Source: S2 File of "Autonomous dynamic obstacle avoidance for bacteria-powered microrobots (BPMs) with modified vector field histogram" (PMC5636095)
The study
The authors blot Serratia marcescens bacteria onto small SU-8 plates to make microrobots. Attached bacteria move the plate by themselves, and an electric field (up to 20 V/cm) steers it because the bacteria are charged. A computer algorithm chooses the field direction in real time from tracked camera images.

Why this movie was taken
It tests the algorithm under a long disturbance by one obstacle. The microrobot is a pale four-sided plate, about 25 × 20 µm. The obstacle ("D") is a dark nickel-coated triangle, 43 µm per side, moved by a user with magnetic fields to try to intercept the microrobot. Both start on the right; the goal, labelled "Goal postion", is at top left. Single panel, inverted light microscope, no fluorescence; individual bacteria are not labelled. Coloured marks are software overlays; the paper does not explain the blue triangle, blue square or red line. Clock in seconds; control sampling 0.16 s; scale bar 20 µm. The movie opens with a title card.

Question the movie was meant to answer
How does the microrobot move, relative to the goal and the obstacle, while the obstacle is driven around it?

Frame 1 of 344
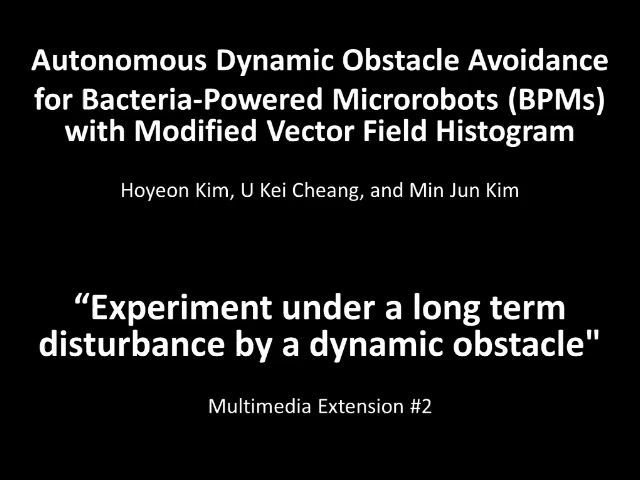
The living engine here is a carpet of *Serratia marcescens* stuck to a small SU-8 plate. From other work, each rod-shaped cell carries several helical flagella, turned by rotary motors that run on ions flowing across its membrane. Cells attached to a plate keep turning these flagella and pump fluid past themselves. Because they point in many directions, their thrusts partly cancel, and the remainder usually makes a plate drift and spin without a preferred destination.

Steering comes from a different property of the same cells. The bacterial envelope carries net charge, typically negative from its lipopolysaccharide and other surface groups, so an electric field pulls the coated plate electrophoretically, normally toward the positive electrode. The cells therefore supply both undirected propulsion and a charged handle, while the choice of heading belongs to the computer; any avoidance should not be read as bacterial sensing of the obstacle.

The experiment asks whether this handle can bring the plate to its goal while a magnetically driven nickel triangle, larger than the plate, keeps trying to intercept it. The frame holds only the title card, announcing a "long term disturbance by a dynamic obstacle", so neither bacterial activity nor plate motion can be judged yet.

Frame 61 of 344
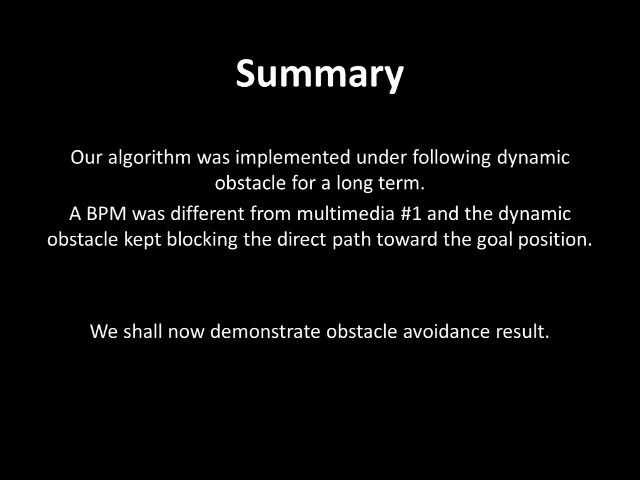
The bacterial plate has still not appeared, so this interval says nothing yet about flagellar activity or steering. The summary card does add one biologically useful point: this microrobot is a different one from the first movie. Each blotted plate carries its own arrangement of *Serratia*, and in other bacteria-driven plates the number and orientation of attached cells set how fast the plate drifts and spins. This carpet therefore probably has its own self-propulsion and its own electrophoretic response, and speeds from the other experiment should not be assumed here.

The card also says the obstacle "kept blocking the direct path" to the goal. That is the authors' statement, to be checked against the movie. If it holds, the plate will need repeated changes of field direction, which tests whether its charged cells stay responsive while their flagella keep adding undirected motion.

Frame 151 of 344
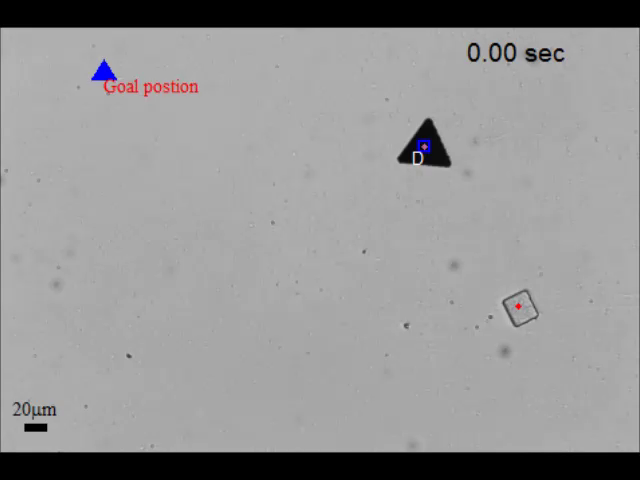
The bacterial plate is now in view at clock zero, so this frame gives its starting state but not yet its motion. The *Serratia* carpet is not resolved as individual cells: the plate's interior shows only faint texture, and neither cell coverage nor flagellar activity can be read from it. The plate's tilt is a useful reference, because later rotation could report unbalanced flagellar thrust.

By the scale bar, the cells must carry their load roughly 420 µm to the goal, many plate lengths. The nickel triangle lies about 165 µm from the plate, centre to centre, and some 80 µm to one side of the straight route, so it is not yet blocking that path as the summary card described.

At this size viscosity overwhelms inertia, so the plate should not coast: its velocity at each moment should reflect the current flagellar thrust plus the electric pull on its charged cells.

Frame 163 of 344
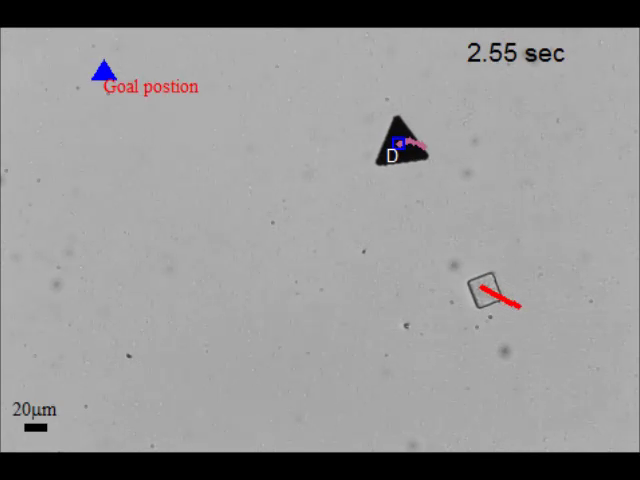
The bacterial plate is now travelling almost straight toward the goal, about 35 µm in 2.55 s, or roughly 14 µm/s. It moves from the first sampled steps and holds a fairly even pace, as expected where viscous drag leaves no coasting or gradual acceleration. Specks around it stay in place, so the view is not drifting, though specks stuck to the floor could not rule out fluid flow. So steady a heading, lined up with the goal, is best explained by the field pulling the charged *Serratia*. Flagellar thrust probably adds to it, but without a field-off comparison the two shares cannot be separated.

The plate also turns clockwise by about 5°. This slow rotation probably reflects unequal thrust across the carpet, and it hardly bends the path, since electrophoretic pull need not follow the plate's orientation.

The triangle, jerked around by its magnet, has shifted goalward but still lies some 75 µm off the direct route, so avoidance has yet to be tested.

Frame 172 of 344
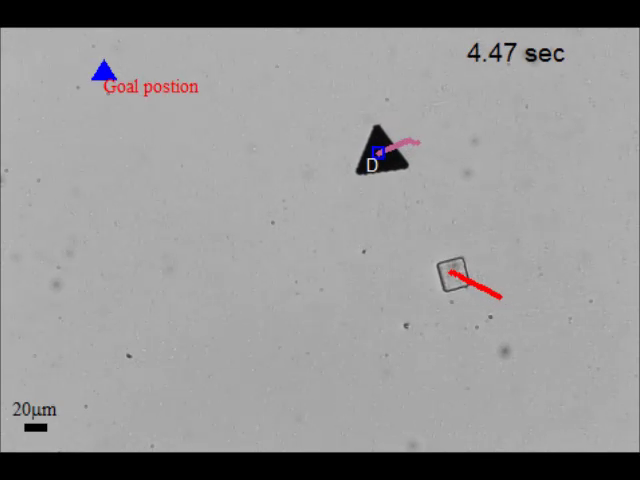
The bacterial plate keeps its goalward course, covering about 31 µm in 1.92 s, or roughly 16 µm/s. This is close to its earlier pace, if slightly faster, and its track is still straight. The combined flagellar thrust and electric pull on the charged *Serratia* therefore seem to have stayed nearly constant.

The plate turns clockwise by another 6°, in the same sense as before and slightly faster. That persistence supports a built-in imbalance of thrust across the carpet, since random jostling would tend to reverse. Because the path does not curve with this rotation, a push fixed to the plate is probably not dominating its travel. The test is weak, because the turn is small and the controller, whose commands are not shown, could be re-aiming the field to cancel such a push.

The magnet pulls the triangle goalward and closer to the direct route, now about 60 µm to the side, but the plate makes no clear evasive turn. The dark patch inside the plate is an out-of-focus speck seen through it, not a change in the bacteria.

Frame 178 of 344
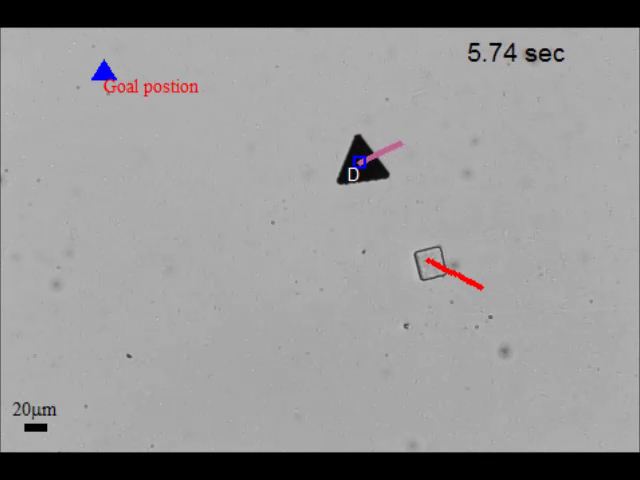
The bacterial plate holds its nearly straight run toward the goal, covering about 22 µm in 1.27 s, or roughly 17–18 µm/s. Each interval has been a little faster than the last, so since about 14–15 µm/s at the start the combined flagellar thrust and electric pull on the *Serratia* has crept up rather than weakened, with no sign that the carpet is tiring. A stronger field, more vigorous flagella or less drag near the floor could each do this, and the movie does not say which.

The plate's clockwise turning has almost stopped: it gains only about 1°, bringing the total to some 12° with almost no change in heading. This weakens the idea of a constant thrust imbalance built into the carpet.

The magnet is now bringing the triangle toward the plate's route, closing their centre spacing from about 128 to 110 µm and leaving it roughly 45 µm to the side. The plate still makes no distinct evasive turn. The speck it has passed over emerges behind it, unmoved.

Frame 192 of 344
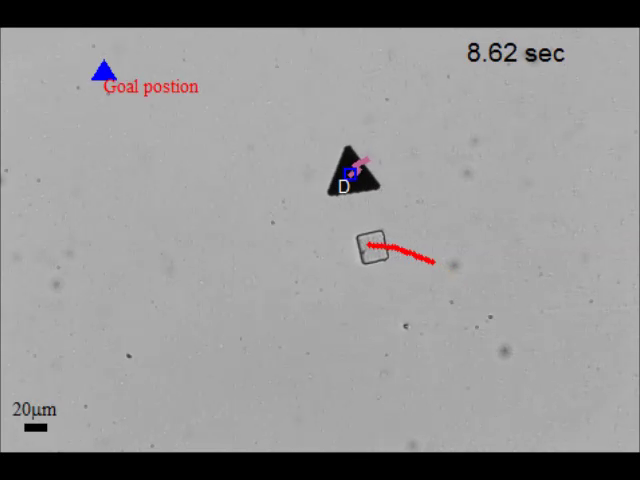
The charged *Serratia* carpet now appears to be pulled along a new heading, giving the plate its first clear evasive turn. From about 7.2 s its path bends roughly 20° away from the triangle, ending nearly 30° off the bearing to the goal. It covers about 52 µm in 2.88 s, near 18 µm/s, without slowing, so the bacterial plate gives up direction rather than speed.

The plate keeps nearly the same tilt through this bend, so it does not swing around like a swimmer steering its own thrust. This favours a redirected electric pull on the cells. Flow from the triangle, which briefly spins near the start of the bend, could contribute, but the new heading outlasts that jerk, and viscosity would not let a brief push persist.

The clockwise rotation stays almost stopped, so any net flagellar torque remains small while the plate changes course. The triangle is about 65 µm away centre to centre, without contact.

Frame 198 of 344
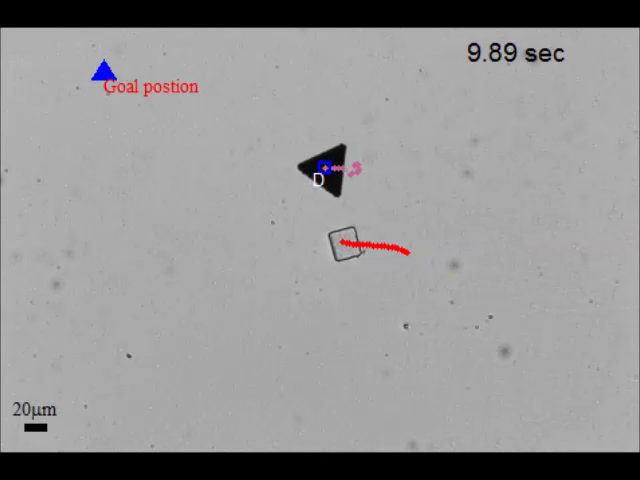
The charged *Serratia* carpet first carries the plate further along its evasive course, then begins a partial return toward the goal. Until about 9.1 s the plate heads a little over 30° off the goal bearing; from about 9.25 s its path bends back by some 12°, ending near 22° off. It covers about 25 µm in 1.27 s, near 20 µm/s, with about 270 µm left, so the bacteria keep up their pace through the bend.

The triangle sits almost still, then turns abruptly at about 9.25 s, shifts several micrometres away from the plate and is pulled goalward alongside it, leaving their centre spacing near 70 µm. The plate's bend starts at that moment. Flow drawn by the jerk could have helped start it, but the new heading persists afterwards, which in viscous fluid needs a lasting force. A re-aimed electric pull, answering the triangle's shift, therefore fits better, with flagellar thrust an unseparated addition.

The plate's tilt changes by only 2–3°, anticlockwise, with no resumed clockwise turning. Any net flagellar torque is therefore small or balanced now, further weakening the idea of a fixed thrust imbalance.

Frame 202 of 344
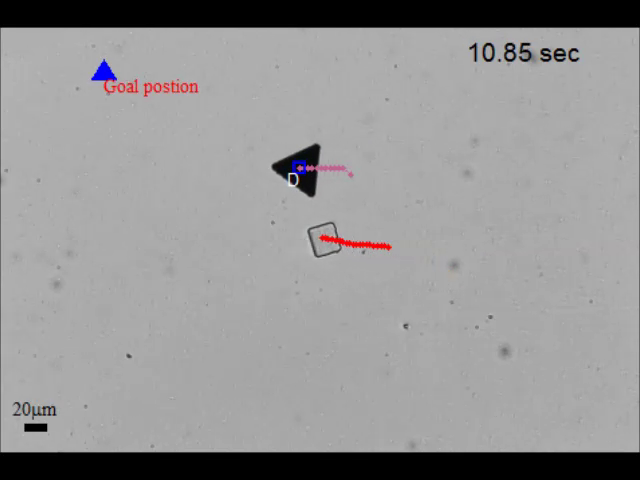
The charged *Serratia* carpet is holding the plate on a compromise course, partly back toward the goal while keeping clear of the triangle. The plate covers about 19 µm in 0.96 s, near 20 µm/s, on a nearly constant heading that leaves it about 25° off the goal bearing.

The plate's tilt stays fixed to within about 1°, so the course settled by the last bend is being held without the plate turning. As before, that fits a re-aimed electric pull on the cells better than a change in flagellar push, though the field is not shown. The triangle, dragged forward at about 24 µm/s, would tend to draw fluid along its own path, which does not readily explain an oblique heading kept this steady.

The triangle now lies only about 37 µm off the direct route, close enough for its corner to obstruct the plate, which probably explains why the return is only partial. Centre spacing is about 68 µm, without contact.

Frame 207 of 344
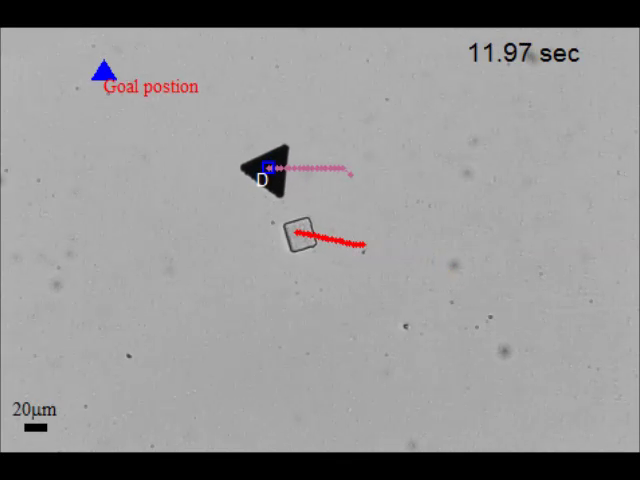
The charged *Serratia* carpet holds the compromise course it had just adopted, and the partial return to the goal goes no further. The plate travels about 22 µm in 1.12 s, near 20 µm/s, in a nearly straight line. Because the goal's bearing shifts as the plate passes obliquely, this steady course ends slightly further off it, at nearly 30°, with about 225 µm left.

The triangle moves almost parallel at about 24 µm/s and now lies only some 27 µm off the direct route, so its body and the plate's width would overlap on that path. This is the clearest evidence so far that the obstacle blocks the route, and it probably explains the held detour.

The plate's tilt stays unchanged, so net flagellar torque remains small. Its speed has barely changed since the first bend, but it is about a third higher than at the start, a slow rise larger than measuring error. Stronger field or thrust, or lower drag, could explain the whole rise; flow dragged by the triangle could contribute a little now, since it moves alongside with a gap of roughly 23 µm. No contact occurs.

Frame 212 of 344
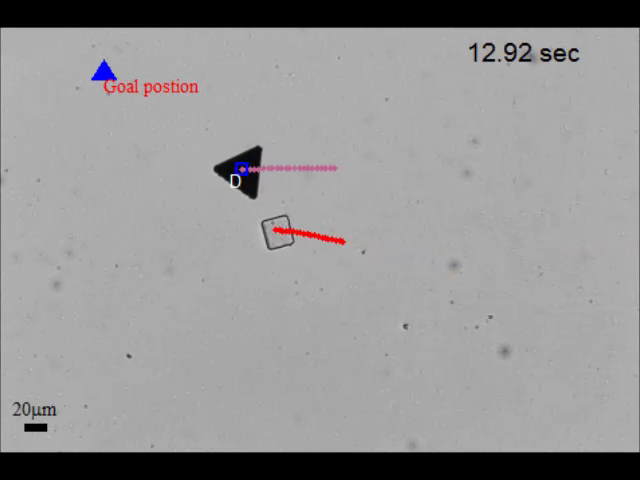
The charged *Serratia* carpet keeps the plate on its detour, giving up still more direction toward the goal while holding its pace. The plate covers about 19 µm in 0.95 s, near 20 µm/s, almost parallel to the triangle. Its heading flattens by perhaps 3–5°, barely above measuring error, but the goal's bearing also shifts, so it ends about 35° off that bearing with roughly 205 µm left.

The triangle, pulled along at about 24 µm/s, now lies only some 19 µm off the direct route, with one face running nearly alongside it. The plate could not take that path without contact, which probably explains why the electric pull on the cells is not turned goalward. The slight flattening also points the way dragged fluid would push, so a small flow contribution remains possible.

Tilt stays fixed, so net flagellar torque is still small. The gap holds near 21 µm, without contact. The dark dot now inside the plate is a stationary speck it passes over, not the bacteria.

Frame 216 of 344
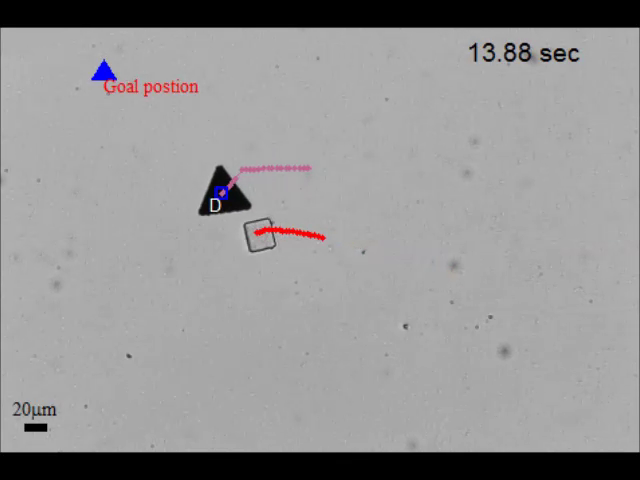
The charged *Serratia* carpet now carries the plate away from the triangle in a second, sharper evasion. The magnet abruptly turns the triangle by 13.24 s and drives it toward the plate, where it sits almost squarely on the direct route to the goal. This supports the authors' statement that it blocks the path.

The plate first keeps its course, then from about 13.5 s bends until it heads roughly 60° off the goal bearing. It shows no jolt during the triangle's fastest jump, and the short lag fits a controller re-aiming the electric pull on the cells. Fluid pushed ahead of the triangle is now a stronger alternative, because the gap has shrunk to about 13 µm and the plate bends the way such flow would push.

The plate covers about 16 µm in 0.96 s, perhaps slightly slower than before, with about 200 µm left. Its tilt is unchanged, so the bacteria are not swinging it around by uneven flagellar thrust. No contact occurs.

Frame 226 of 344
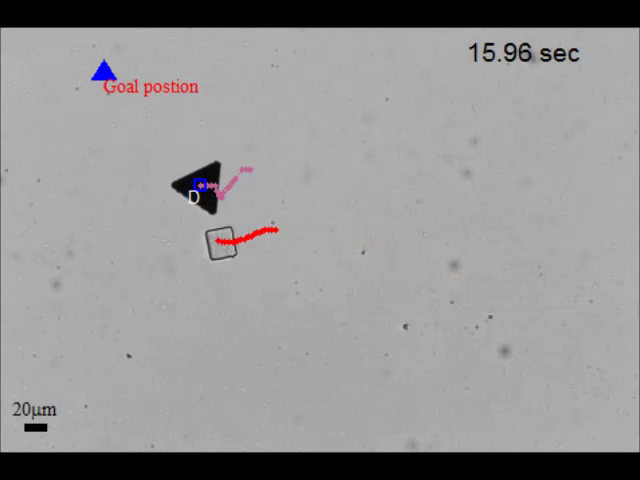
The charged *Serratia* carpet sustains its second evasion, then levels off to pass alongside the triangle. Until about 15.3 s the plate slides away on a heading roughly 65–70° off the goal bearing; it then bends goalward, ending some 50° off. Only about 16 of its 35 µm of travel counts as progress, leaving roughly 180 µm.

The triangle's centre barely moves from 14.20 to 14.84 s and its orientation holds, yet the plate continues obliquely. At this scale, pushed fluid should stop when the pusher stops, so this weakens the flow explanation I raised last time and favours a redirected electric pull on the cells.

The triangle then flips and is pulled goalward, and the plate's bend follows, probably another re-aiming. Its speed falls to about 16 µm/s during evasion and recovers to nearly 20, so the bacteria show no lasting loss of drive. A sharp 4° anticlockwise jerk of the plate coincides with the triangle's turn at 14.20 s, so local flow can rotate the plate across so small a gap. The plate then creeps clockwise by about 6° by 15.3 s, partly while the triangle is still, which could be weak flagellar torque. The gap is mostly 12–15 µm, without contact.

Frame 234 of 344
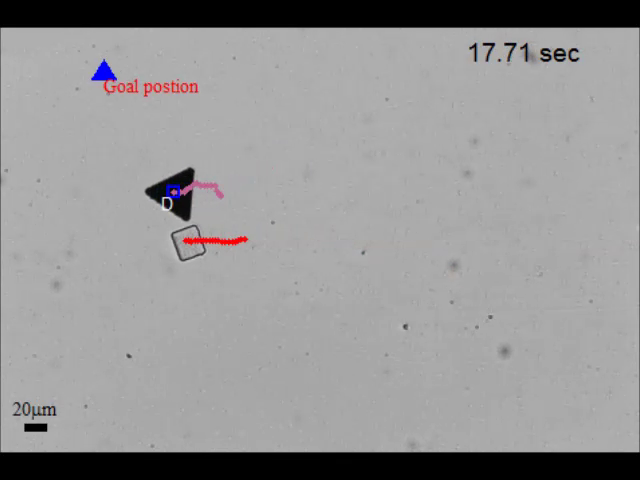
The charged *Serratia* carpet keeps the plate passing beside the triangle, and the goalward bend from the last interval stops at a nearly straight, level course. The plate covers about 29 µm in 1.75 s, a steady 16–17 µm/s. Because the goal's bearing shifts, this course goes from roughly 55° to 65° off it, leaving nearly 170 µm. The triangle still sits almost squarely on the direct route, which probably explains why the electric pull on the cells is not turned goalward.

The triangle reorients twice, and by 17.39 s its nearest corner comes within about 7 µm, the closest so far, without contact. The plate shows no sideways jolt, so any fluid push is small beside what drives it.

The plate does turn counterclockwise by about 10°, mostly after 16.75 s. This is opposite to the earlier turns, further weakening a fixed flagellar imbalance. Local flow from the triangle is plausible, but some turning precedes its second swing, so changing flagellar torque remains possible.

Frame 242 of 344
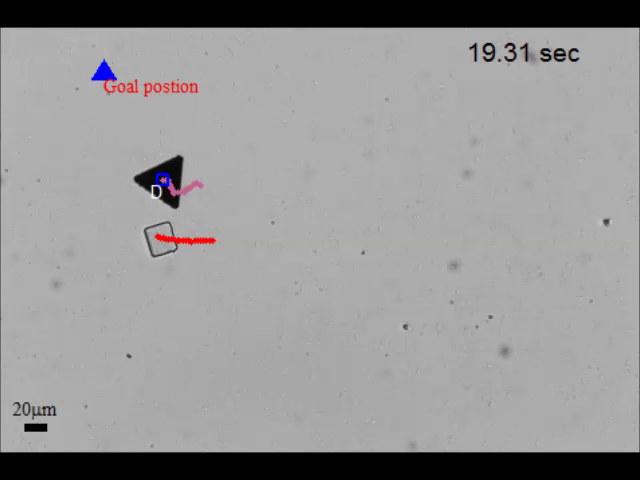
The charged *Serratia* carpet carries the plate past the triangle's flank and, as the gap opens, begins a slight turn toward the goal. The plate covers about 25 µm in 1.60 s, near 16 µm/s, so the bacteria keep their drive. It runs level until roughly 18.7 s, then bends goalward by some 10–15°, leaving it nearly 60° off the goal bearing with about 155 µm to go.

The magnet flips the triangle by 17.87 s and draws it away, so the gap widens from about 6 to 13 µm. It still partly covers the direct route, which probably explains why the electric pull is only modestly re-aimed. The bend also roughly coincides with the triangle flipping back, so dragged fluid may contribute.

The plate turns counterclockwise by 4–5° before 18.51 s, mostly during the triangle's first flip, then back clockwise by about 8° by 19.31 s, with its largest step, about 3°, as the triangle flips between 18.67 and 18.99 s. This timing makes local flow the likelier cause of those steps. The clockwise turning goes on at about 10°/s after that flip, so changing flagellar torque is not excluded.

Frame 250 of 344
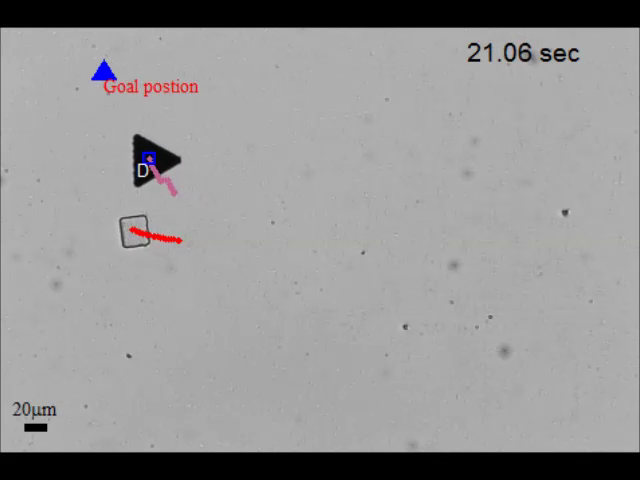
The charged *Serratia* carpet bends the plate further goalward as the magnet draws the triangle away. From 20.26 s the heading steepens by perhaps 10–15°, ending about 55° off the goal bearing with roughly 143 µm left. The gap widens to about 26 µm, but the triangle still overlaps the edge of the direct route, probably explaining the partial return.

A loose dark speck several hundred micrometres away drifts almost parallel to the plate, at about 20 µm/s, while other specks stay put. That far from the triangle, this supports a chamber-wide field re-aiming both, though it could also be bulk or field-driven fluid flow.

The plate slows to about 13 µm/s; weaker drive or drag from the triangle's flow are both possible, and no lasting fatigue is shown. It turns clockwise by about 8–10°, mostly after the triangle's flip ends by 19.62 s. This weakens my earlier attribution to flips and keeps flagellar torque plausible.

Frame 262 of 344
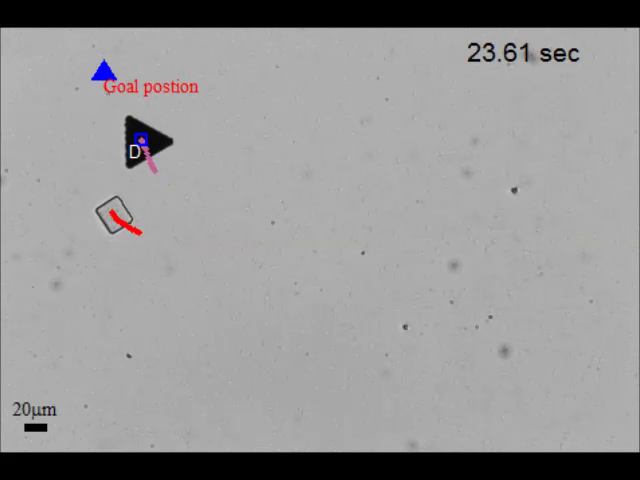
The charged *Serratia* carpet is losing speed on its curved return. The plate covers about 23 µm in 2.55 s, falling from roughly 11 to 7 µm/s, with most of the loss in its sideways motion. Its heading therefore bends to about 40° off the goal bearing, with some 126 µm left. The triangle now sits just beside the direct route, leaving almost no clearance for the plate's width.

The distant drifting speck still moves at 17–20 µm/s and keeps its heading while the plate bends, so it supports a shared steering cause less well than I suggested. A uniformly weaker field is also unlikely; opposing flagellar thrust or extra drag near the floor could slow the plate.

After 21.86 s the plate turns counterclockwise by about 30°, its fastest rotation so far. This begins before the triangle's second flip and continues after it, roughly 25 µm away, favouring changing flagellar torque over local flow.

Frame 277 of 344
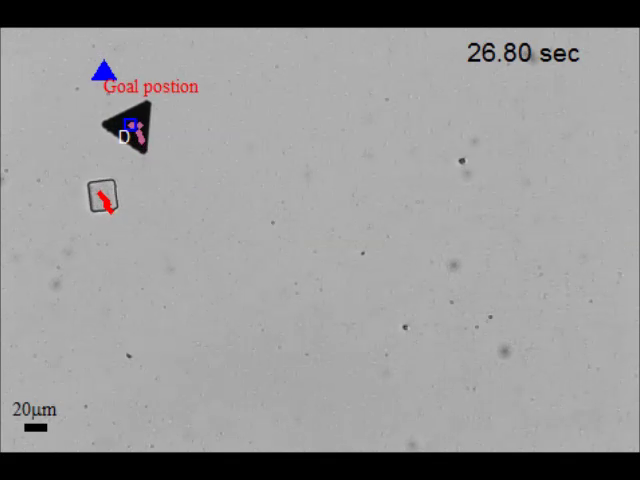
The charged *Serratia* carpet is still moving slowly, and its goalward turn proves brief. The plate covers about 20 µm in 3.19 s, roughly 6–7 µm/s, so its slowdown persists. It stays about 35° off the goal bearing until roughly 24.3 s, points almost straight at the goal from about 24.4 to 24.9 s, then veers back to 35–40° off, with about 110 µm left.

The brief correction follows a flip of the triangle by 24.41 s, which widens the gap, and the veer follows as the triangle slides toward the direct route until 25.05 s. Both probably reflect a re-aimed electric pull. The distant speck supports this: between about 24.4 and 25.05 s it also steepens and slows, then returns to its old course when the plate does. That suggests a shared change of field or fluid motion. Before and after, the speck travels at 17–20 µm/s, so what slows the plate looks local: opposing flagellar thrust or extra drag near the floor.

The plate turns clockwise by about 26°, nearly all after 24.41 s. The triangle lies nearly still from 25.05 s, about 35–40 µm away, while the turning goes on, which argues against its flow and favours flagellar torque, whose sense has reversed since the last interval.

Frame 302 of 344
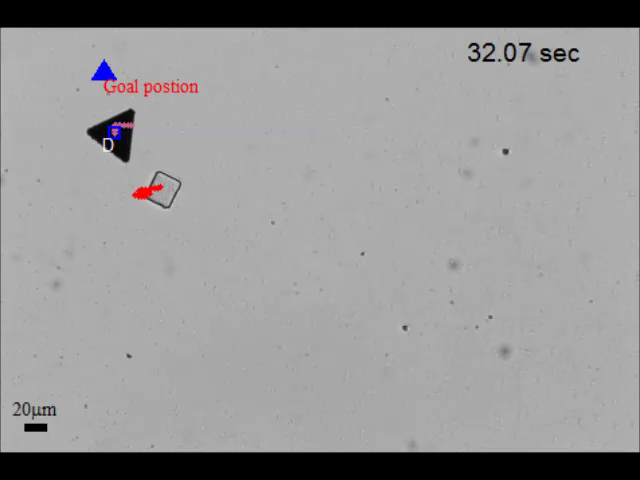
The charged *Serratia* carpet is carried back roughly along the way it came, then swings to and fro before retreating further. The bacterial plate reverses soon after 26.80 s and runs back about 36 µm at some 25 µm/s. From about 28.24 s it repeatedly swaps direction: four short moves back toward its earlier side alternate with renewed retreat, each lasting roughly 0.3–0.6 s. Individual steps reach 15–26 µm/s, so the bacteria are not idle although the net drift is only about 3 µm/s. From 31.11 s it retreats steadily, ending on the triangle's other flank, about 119 µm from the goal instead of 111.

So regular an alternation, with the triangle still until 29.20 s, most likely shows the controller switching between two ways round, each passed straight to the cells as a reversed pull.

The loose speck, over 300 µm away, shares the first reversal and the swaps after 29.84 s, which supports a chamber-wide field, although bulk flow could also carry both. Between 28.06 and 29.52 s it only twitches while the plate swings, as if briefly held by the floor.

The fast steps argue against lasting extra drag or exhausted cells. The plate turns clockwise by about 34°, mostly after 29.2 s and with no reversals to match the path, again favouring flagellar torque.

